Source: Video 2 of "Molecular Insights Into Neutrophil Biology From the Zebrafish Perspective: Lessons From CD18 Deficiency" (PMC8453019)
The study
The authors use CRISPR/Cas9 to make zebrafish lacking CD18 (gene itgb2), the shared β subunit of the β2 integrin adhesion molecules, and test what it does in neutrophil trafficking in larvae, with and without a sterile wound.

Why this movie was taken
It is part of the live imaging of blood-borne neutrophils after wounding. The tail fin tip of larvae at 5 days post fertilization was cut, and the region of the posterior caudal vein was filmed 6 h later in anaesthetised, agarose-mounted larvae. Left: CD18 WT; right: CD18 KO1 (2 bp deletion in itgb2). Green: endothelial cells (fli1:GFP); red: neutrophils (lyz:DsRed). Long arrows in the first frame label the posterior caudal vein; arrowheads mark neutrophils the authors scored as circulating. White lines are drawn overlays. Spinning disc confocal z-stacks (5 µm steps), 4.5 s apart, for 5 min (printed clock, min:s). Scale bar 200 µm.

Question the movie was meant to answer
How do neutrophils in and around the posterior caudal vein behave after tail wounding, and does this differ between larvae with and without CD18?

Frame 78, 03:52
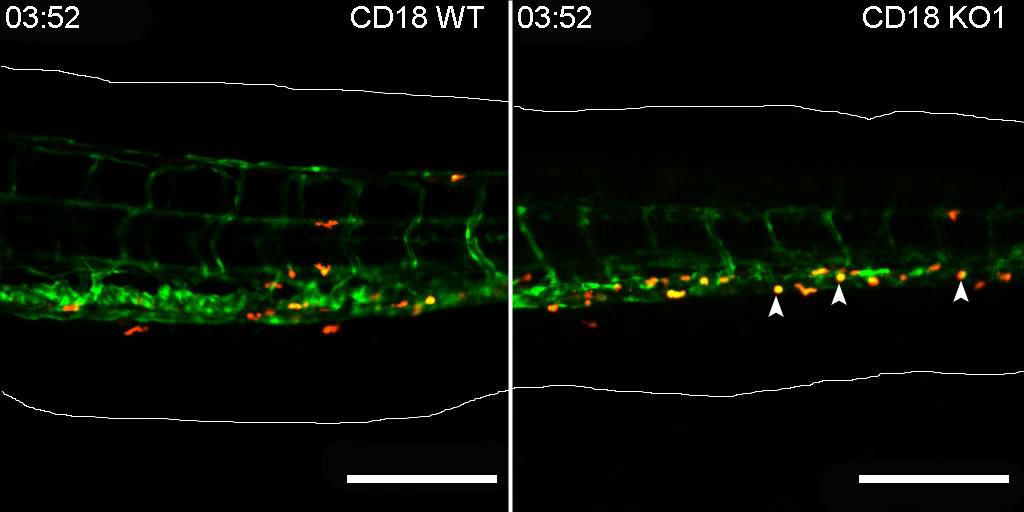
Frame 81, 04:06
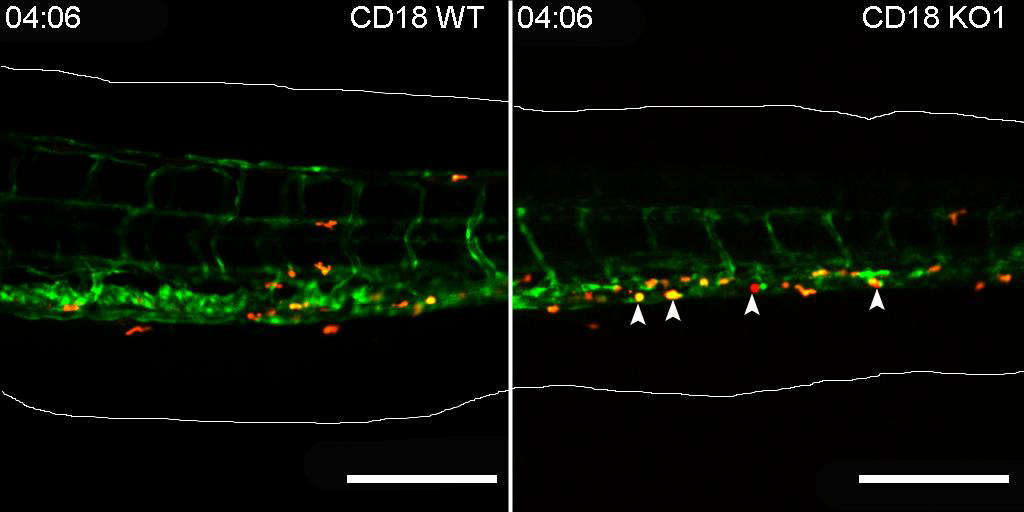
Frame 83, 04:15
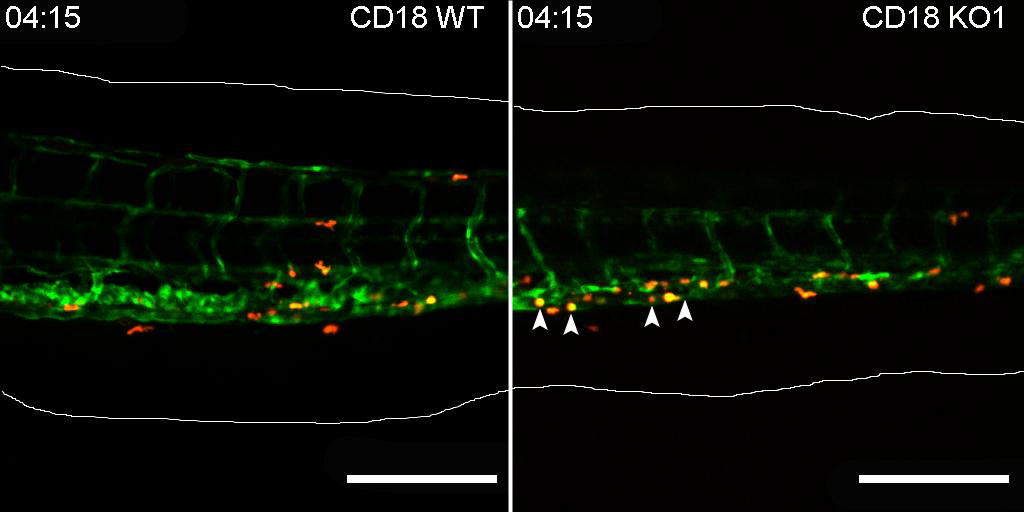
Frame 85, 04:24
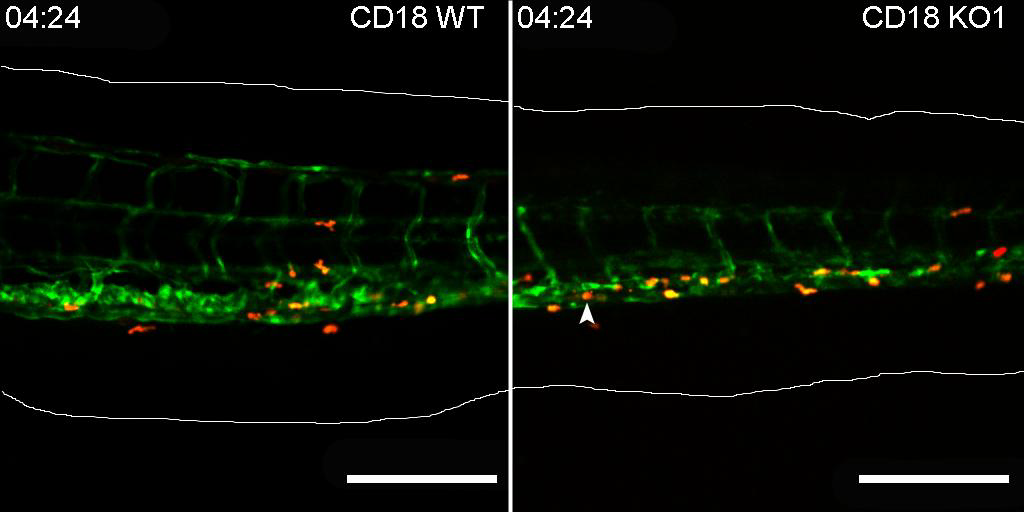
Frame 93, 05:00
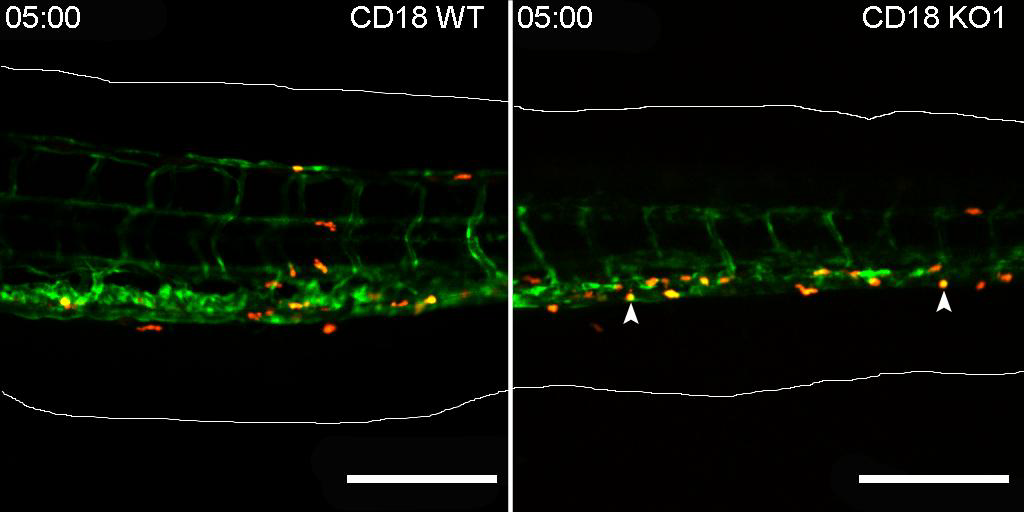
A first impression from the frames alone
A blood-borne wild-type neutrophil stops at a dorsal vessel junction, away from the vein. Seen: a bright neutrophil appears for one stack beside the artery at 04:37. At 04:42 a similar cell sits at the dorsal junction about 115 µm away, elongates along the vessel and stays within about 10 µm until 05:00. The stopping point coincides with a node that already had strong fli1:GFP signal. Inference: the cell was carried up the intersegmental vessel and arrested at a junction or narrowing. It is the only likely halt after arrival by flow in the movie, and it is in the larva with CD18. β2-integrin adhesion, mechanical lodging and sluggish flow all remain possible, and the identity across the two stacks is not certain.

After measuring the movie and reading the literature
Blood-borne neutrophil halts in a narrow dorsal vessel
In one normal zebrafish larva, one neutrophil that was probably delivered by the blood stopped in a thin vessel along the back and stayed for the last 18 seconds of the film; why it stopped cannot be told.

The halt is real, but it is one cell in one larva: one halt among three candidate passages through the small dorsal vessels of the wild type, against none among one in the mutant. The tests that would give its cause (lumen width, flow at the site, longer dwell, many larvae of both genotypes) cannot be run on this film.

What is seen: at 04:37 a bright neutrophil lies beside the caudal artery for one stack. In the next stack that spot is empty, and a similarly bright cell sits at the dorsal trunk vessel, where no neutrophil had been in 63 earlier stacks. It stands upright at a segmental-vessel opening, then lies along the trunk vessel. It stays at least 18 s, until the film ends, creeping 1.9 µm in the last 13.5 s. Two details of the first reading need correcting: the straight distance is 139 µm, and the cell stops about 22 µm from the bright GFP node, not on it.

What is inferred: delivery by flow. Crawling could not cover that distance in 4.5 s, and other blood cells pass through neighbouring vessels. Identity with the arterial cell is likely but not shown, since another bright cell passes at frame 90.

The cause is untested. I slightly favour lodging, because the halted cell is about 18 x 7 µm and free cells in the vein about 12 x 11 µm. Several measurements speak against certainty. The vessel is not unusually narrow at that point. The arterial cell was already elongated, and the halted cell shortens while it stays. Flicker beside it fell to 0.55 of its median, but other regions fell to 0.64-0.82, so a blockage is not shown. Adhesion, or a brief fall in flow, would look the same over 18 s.

The claim that this is the only halt holds poorly for the mutant's crowded vein region, where 94 of 150 planted halts were recovered. No comparison of genotypes is possible. Video 1 cannot test the event.

The paper does not report it. Figure 3B counts cells in a box around the vein that leaves out the dorsal vessel, Supplementary Figure 5 repeats the counts for the second mutant, and the text never mentions these vessels. The nearest paper opened shows wound-responding zebrafish neutrophils in the blood and, after heart injury, along these dorsal vessels on their outer surface. What is left as new is one flow-delivered halt inside such a vessel, a further case of a familiar kind.

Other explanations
1. CD18-dependent adhesive arrest (about 0.25).
- For: the larva has CD18; creep of 1.9 µm in 13.5 s is a crawling-like speed.
- Against: no test of adhesion exists here. 1 of 3 WT passages against 0 of 1 in KO1 says nothing about genotype.

2. Brief stall of flow or low flow, no true arrest (about 0.2).
- For: dwell is cut off at 18 s; activity falls in nearly all WT vessel regions at the end of the film; a fainter red object sits at the same arterial spot in frames 65-66.
- Against: one WT segmental vessel (x=345-362) keeps normal activity, ratio 1.11, and a cell crosses the artery at frame 90.

3. Tissue neutrophil coming into the imaged depth (about 0.05 to 0.1).
- For: z-limits are unknown.
- Against: no red in 63 earlier stacks, neighbours steady, shape change along the vessel in one interval.

4. Splice, duplicate or display artefact (<0.02).
- Against: five stacks with changing shape; the only repeated frames are the opening holds, frames 1-25.

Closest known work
NEAREST OPENED: PMC7604347 (passages). After tail wounding, zebrafish neutrophils enter the vein, become spherical, roll or flow; after heart injury neutrophils move dorsally via segmental vessels and along the DLAV, but on the outer vessel surface. Same: larval wounds, the same vessels, circulating neutrophils at 6 h. Left as new: one apparently flow-delivered halt in the dorsal trunk vessel, cause unknown.

PMC7491649 (opened, passages): mfn2-deficient zebrafish neutrophils stay in the blood and fail to adhere. Differs: another gene; no dorsal-junction halt in the passages read.

PMC8222393 (opened, passages): injected tumour cells arrest in zebrafish vessels, mostly at the arterio-venous junction. Differs: tumour cells, caudal plexus.

PMC8636484 (not opened, abstract): low-velocity zones at bifurcations favour tumour-cell arrest.

PMC8962364 and PMC11710767 (not opened, abstracts): leukocytes or neutrophils stall mouse brain capillaries.

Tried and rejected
- Uniqueness: the search for abrupt persistent arrivals found only WT frame 89. Planted halts recovered: WT ventral 122/150, WT dorsal 140/150, KO ventral 94/150, KO dorsal 147/150. "The only halt in the movie" is weak for the KO ventral region, where 37% of planted halts were missed. The planted cells mimic a bright, saturated cell; faint ones would be missed more often.
- Genotype comparison: rejected, 1 of 3 against 0 of 1 passages, and the KO dorsal trunk vessel is scarcely visible.
- Plug shown by loss of traffic: not established. Beside the cell the ratio is 0.55, but CHT 0.65, mid-flank vessel 0.64, other WT vessels 0.69-0.82, one at 1.11; equally low single steps occur at frames 37-38.
- Locally narrow vessel: not shown; the width is typical of the vessel.
- Stop at the bright GFP node: rejected, 22 µm away.
- A size and planted-cell script stopped part-way; the planted-cell test was rerun.

